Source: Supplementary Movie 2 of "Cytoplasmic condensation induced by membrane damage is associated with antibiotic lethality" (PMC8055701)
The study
The authors treat growing Escherichia coli with antibiotics of three classes (the aminoglycoside kanamycin, the fluoroquinolone ciprofloxacin, the β-lactam ampicillin) and follow single cells by microscopy, alongside bulk survival assays.

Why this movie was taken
It is part of the basic description of the response to ciprofloxacin, which perturbs DNA replication. Wild-type E. coli MG1655 cells, loaded in log phase, are filmed after ciprofloxacin treatment at 10x the minimum inhibitory concentration (working MIC 0.1 µg/mL), in LB medium inside a microfluidic chip with flow. Single panel, phase contrast in greyscale, with no fluorescent marker. The large and small fixed shapes are not identified in the paper. The clock at top left reads hours:minutes:seconds, from 00:00:00 to 18:00:00, in 37 frames, so about 30 min apart if evenly spaced. Scale bar (bottom right) 20 µm.

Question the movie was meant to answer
How do the shape, size, number and phase-contrast appearance of the cells change, if at all, over many hours of ciprofloxacin treatment, and when?

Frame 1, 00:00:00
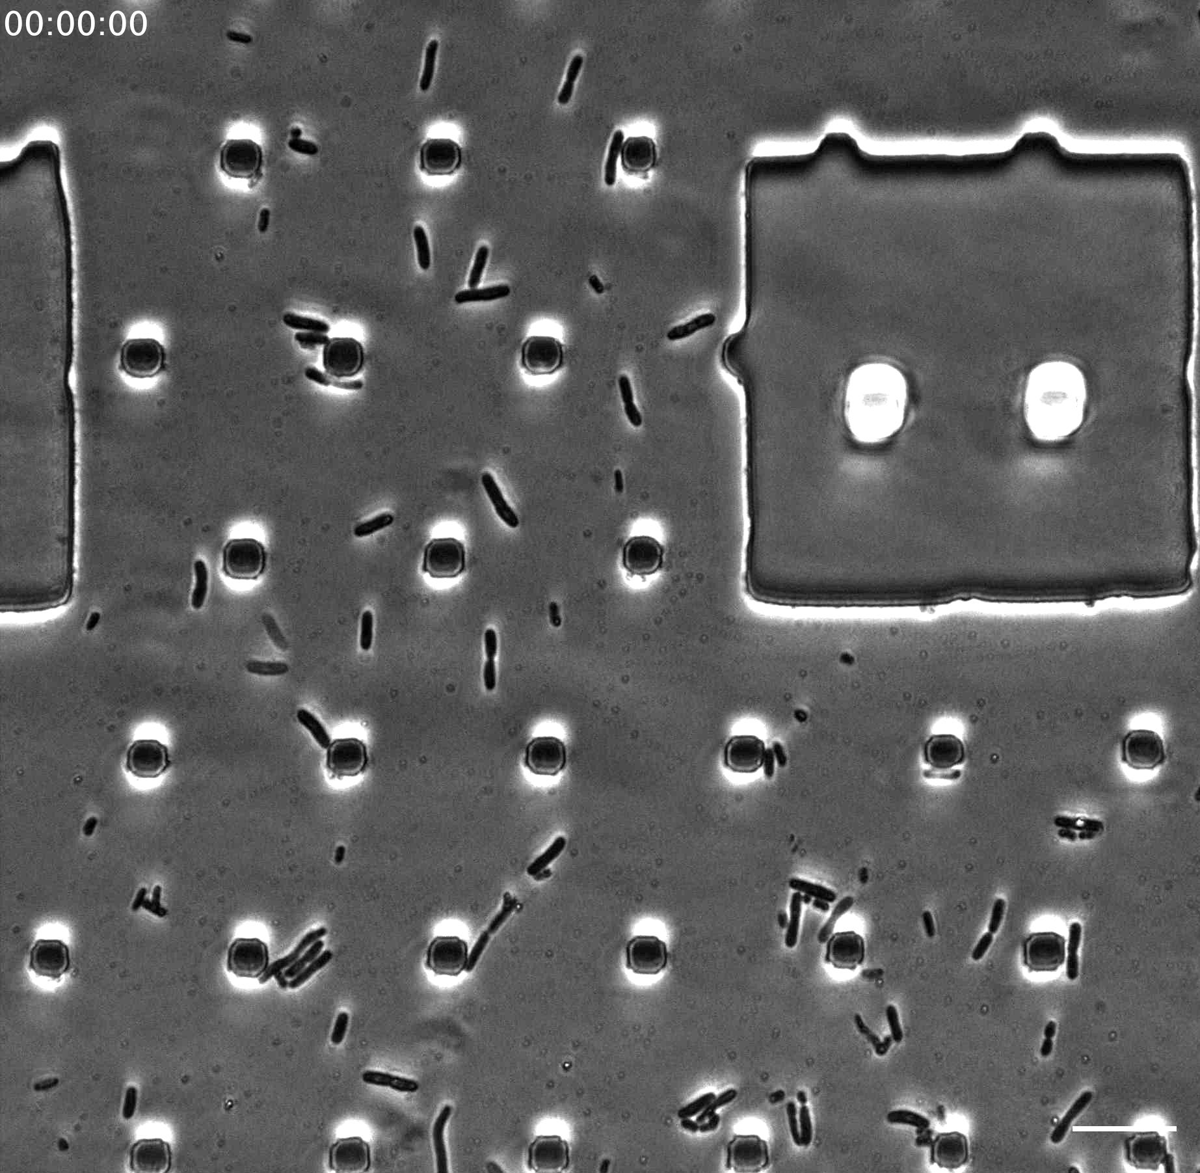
These are wild-type E. coli growing in rich medium. Each rod elongates by inserting new wall along its sides, copies and segregates its chromosome, and then constricts at midcell under the FtsZ ring, so length stays tied to the replication cycle. Ciprofloxacin attacks that link: it traps DNA gyrase and topoisomerase IV on cut DNA, stalling forks and generating double-strand breaks. In other work, this induces the SOS response, whose inhibitor SulA blocks FtsZ assembly, so cells that keep making mass without dividing become filaments. The movie can show whether growth, division and cell integrity come apart under the drug, but without a reporter it cannot show DNA damage or SOS directly.

At the start, the population still looks like one in log phase. Most cells are separate straight rods, from short ones of a few micrometres to long ones near 10 µm by the scale bar, and several of the longer rods narrow at midcell, as expected of cells about to divide. Small side-by-side groups are probably sisters or cells caught together at loading. Nearly all are uniformly phase-dark, meaning dense cytoplasm held by an intact envelope; a few paler ones may be out of focus or already compromised. No filaments many cell lengths long are evident, so any drug effect on shape has yet to develop.

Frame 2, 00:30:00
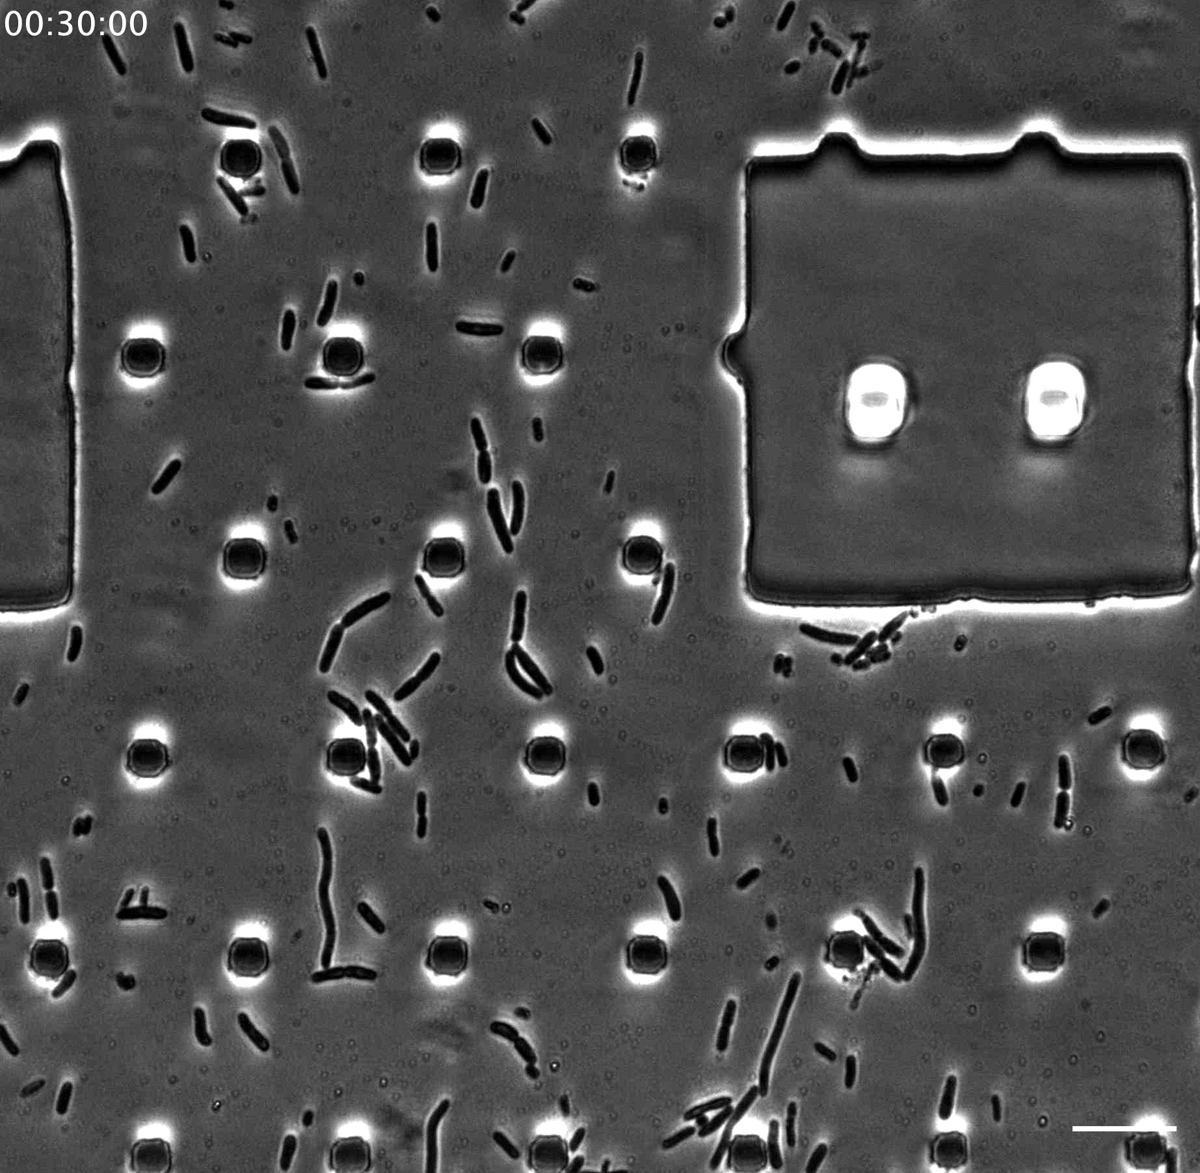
Part of the population now looks as if growth is outrunning division. A few rods have reached roughly 20-26 µm, two to three times the longer cells at the start, including a gently wavy one without obvious constrictions along its length. A 10 µm rod growing at LB rates could get there in 30 minutes if it skipped division, which fits an early SulA-type block, though that remains a guess without a reporter.

The response is uneven: most cells are still ordinary rods, and several are deeply pinched at midcell, probably finishing divisions whose rings were already assembled. Nearly all remain phase-dark, so envelopes seem largely intact and there is no widespread lysis.

More cells are present, but most cannot be matched to the earlier positions, so flow has probably carried cells in and out. The increase is therefore not a measure of division, and the longest rods may have elongated elsewhere.

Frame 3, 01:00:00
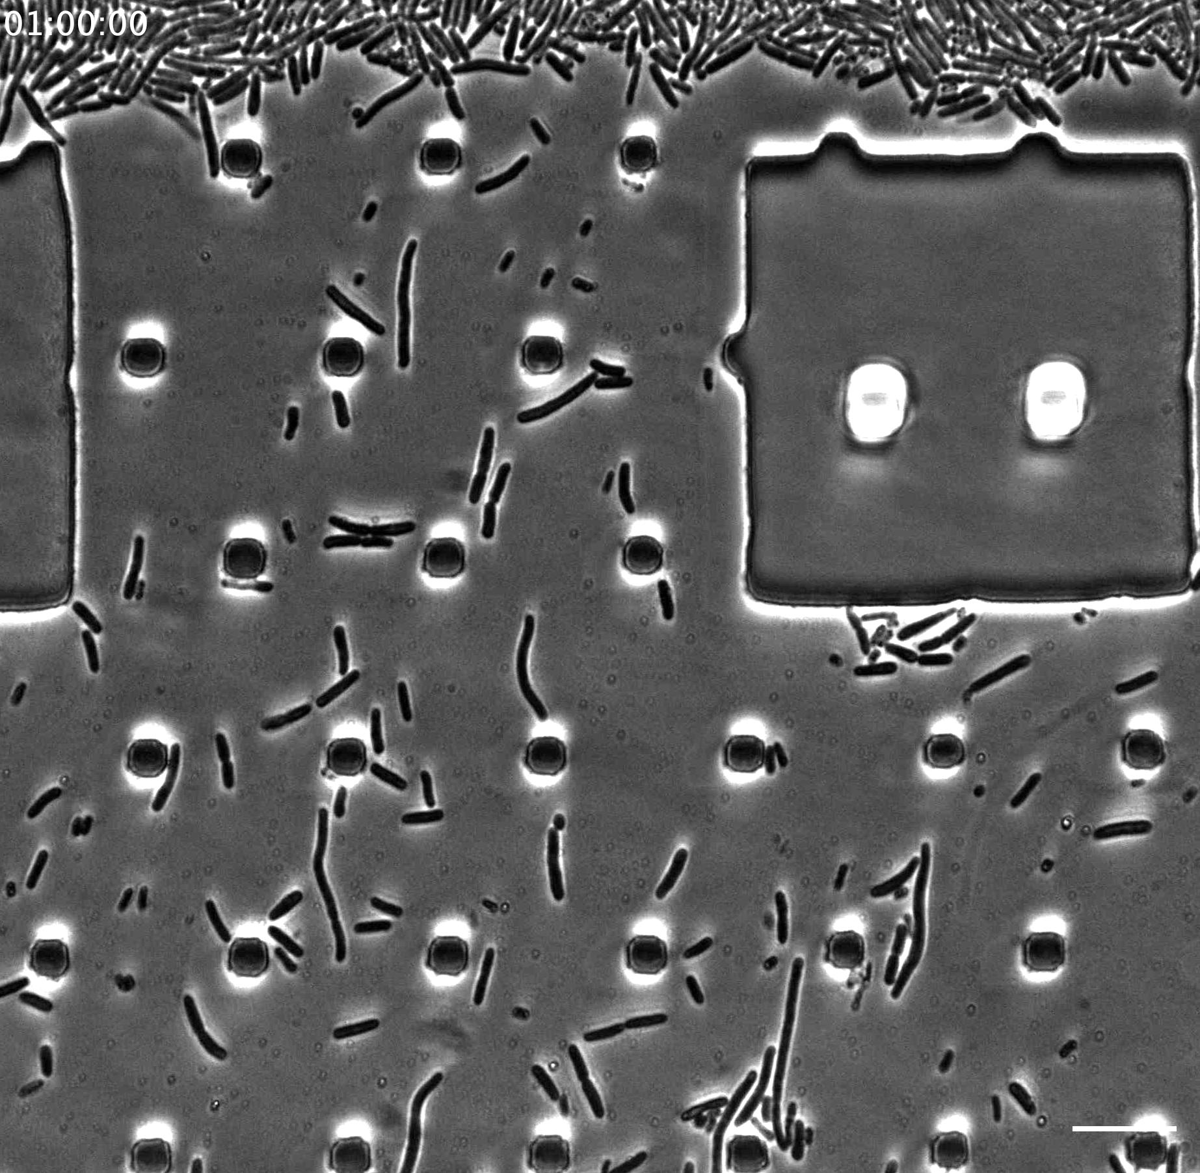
Ciprofloxacin-treated cells that stayed in place are still building envelope without dividing. The wavy filament, the long rod beside the cluster at the lower edge and the one alongside a nearby post have probably lengthened from roughly 22-27 µm to 30-35 µm. Other curved rods of about 20 µm now lie among ordinary ones. No constrictions are evident along most of these cells, consistent with a SulA-type block. That is less than a doubling in 30 minutes, so my earlier suggestion that the longest cells grew from 10 µm rods within the previous interval now looks less likely; they may have arrived long.

The block is still incomplete, because several shorter rods remain deeply pinched at midcell.

Hundreds of mostly ordinary-length rods now pack the upper margin. In-place division could not produce them so quickly, so flow or growth outside the view probably pushed them in. Cells remain mainly phase-dark, with no widespread lysis.

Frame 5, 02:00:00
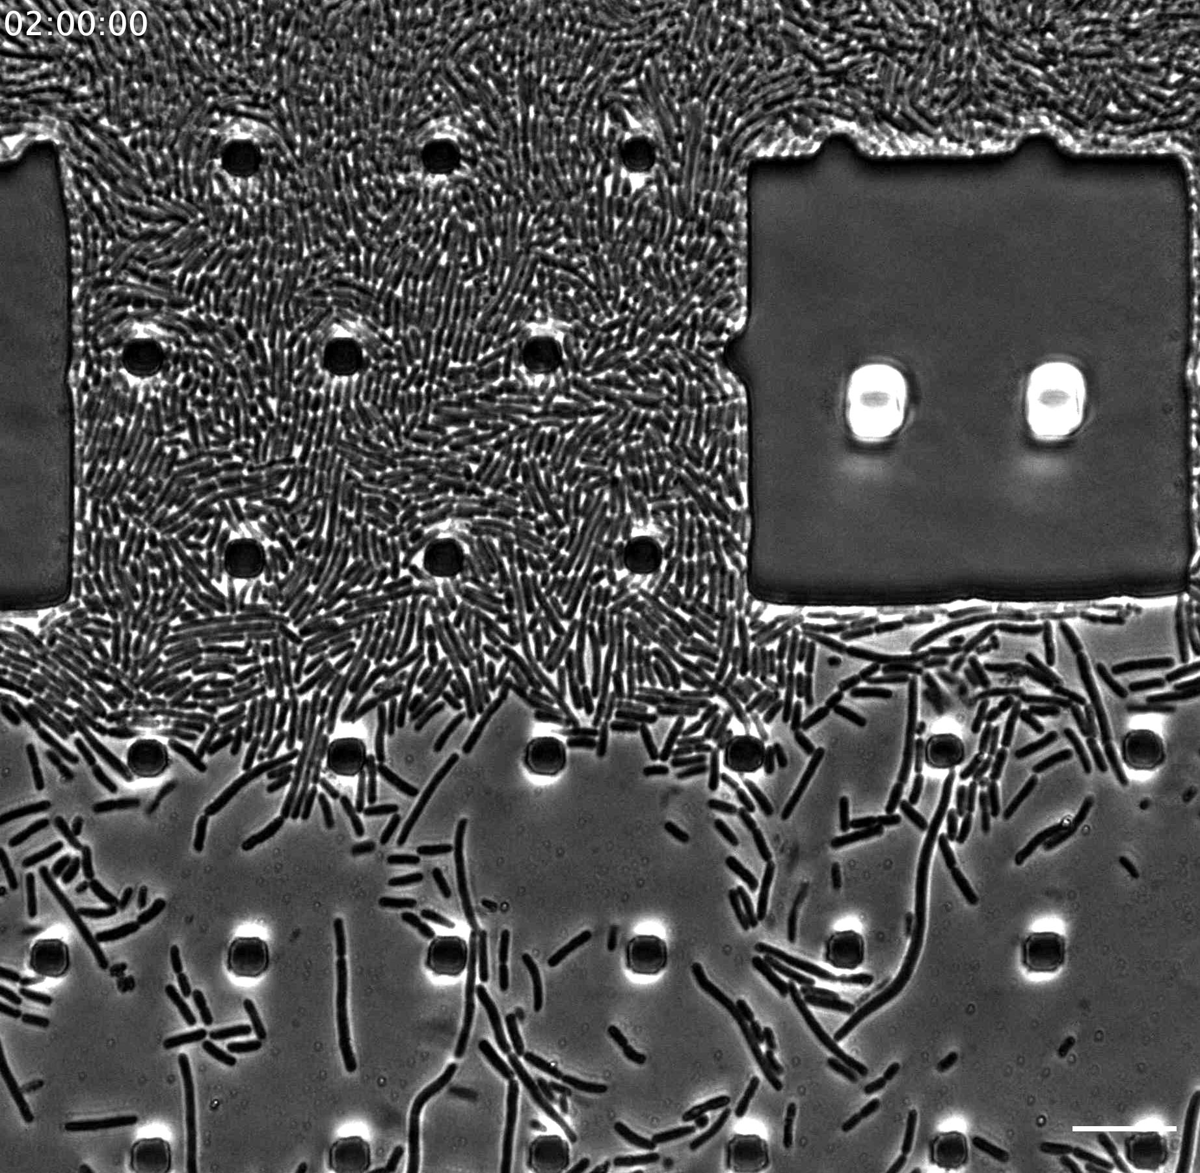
Most of the E. coli in view still divide at ordinary length. Between 01:00 and 02:00 a tightly packed sheet of rods advances roughly 120 µm, filling the space between the large structures. Inflow and growth outside the view probably add cells, but a sheet still made of short rods argues against a population-wide division block. That weakens my earlier reading of an incomplete drug-induced block: ciprofloxacin may not have taken hold, or may have arrived late, and the movie cannot say which.

A minority continue to filament. One long cell beside a post appears to grow from about 30 to 43 to 60 µm, and a curved one goes from about 20 to 35 µm by 01:30 before the sheet covers its site. Their wall synthesis and metabolism remain active without completed division, whether from SOS or pre-existing variation. The paler look inside the sheet is probably overlapping phase halos; I see no widespread lysis.

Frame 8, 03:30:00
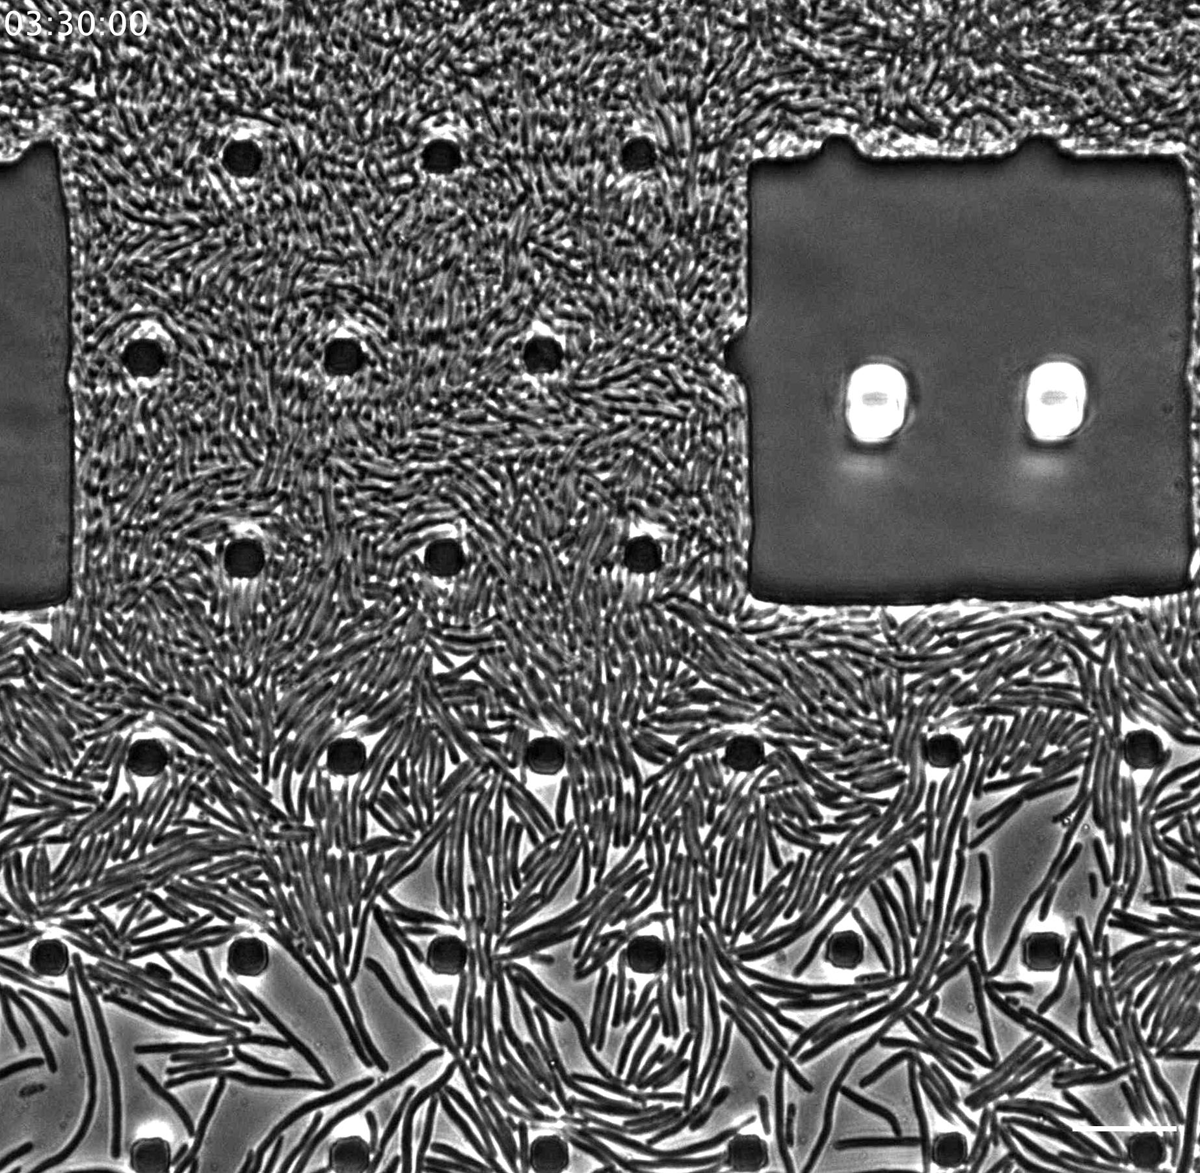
Division now appears to be falling behind growth in much of the E. coli population outside the dense sheet, not just in a few outliers. Ordinary rods are still common among the posts at 02:30, but by 03:30 many neighbours are smooth, gently curved cells about 12-20 µm long. A side-by-side group below the large structure seems to lengthen in place after 03:00. This shift revises my 02:00 doubt: it fits a drug-induced block arriving late, probably through SOS and SulA, although inflow could also have changed the mix.

The block remains incomplete, since some rods still show constrictions or gaps. The long filament beside the post appears to reach about 70 µm by 03:00, then becomes lost in a bundle.

Deeper in the sheet, most resolvable cells still look short. Crowding may limit nutrients and therefore growth, or drug exposure may differ, but stacking and tilt also obscure length there. Cells among the posts stay phase-dark, with no widespread lysis.

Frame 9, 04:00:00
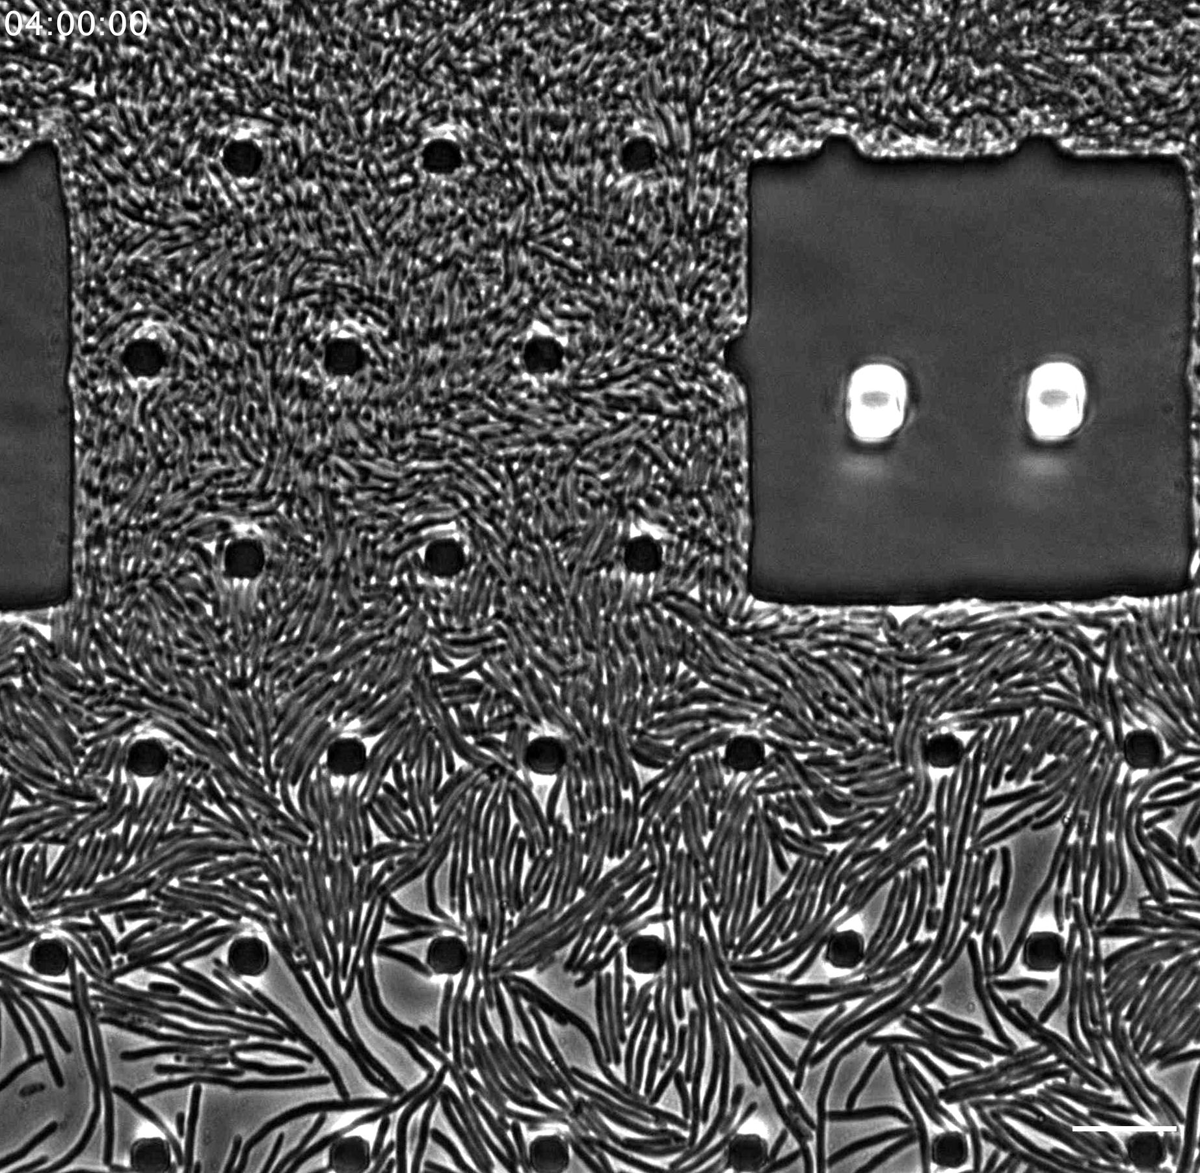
Among the lower posts, ciprofloxacin-treated cells keep enlarging mainly by lengthening, with little sign of completed division. In a loose group there, rods that were mostly about 10-18 µm now reach roughly 20-28 µm. Beside a nearby post, a smooth cell of about 24 µm is replaced by a bowed one of about 35 µm, probably the same cell buckling as it grows against its neighbours. Such gains in place strengthen the case for a division block over inflow of long cells. They are below a doubling in 30 minutes, so growth is probably slower than is typical in LB.

Elongating cells narrow the open spaces and align into bundles that bend around the posts. Some shorter rods and pinched cells remain, so the block is still uneven.

The dense sheet deeper in keeps nearly the same packing, suggesting little growth or displacement there, perhaps because nutrients are limited. Resolvable cells among the posts stay phase-dark, with no evident wave of lysis.

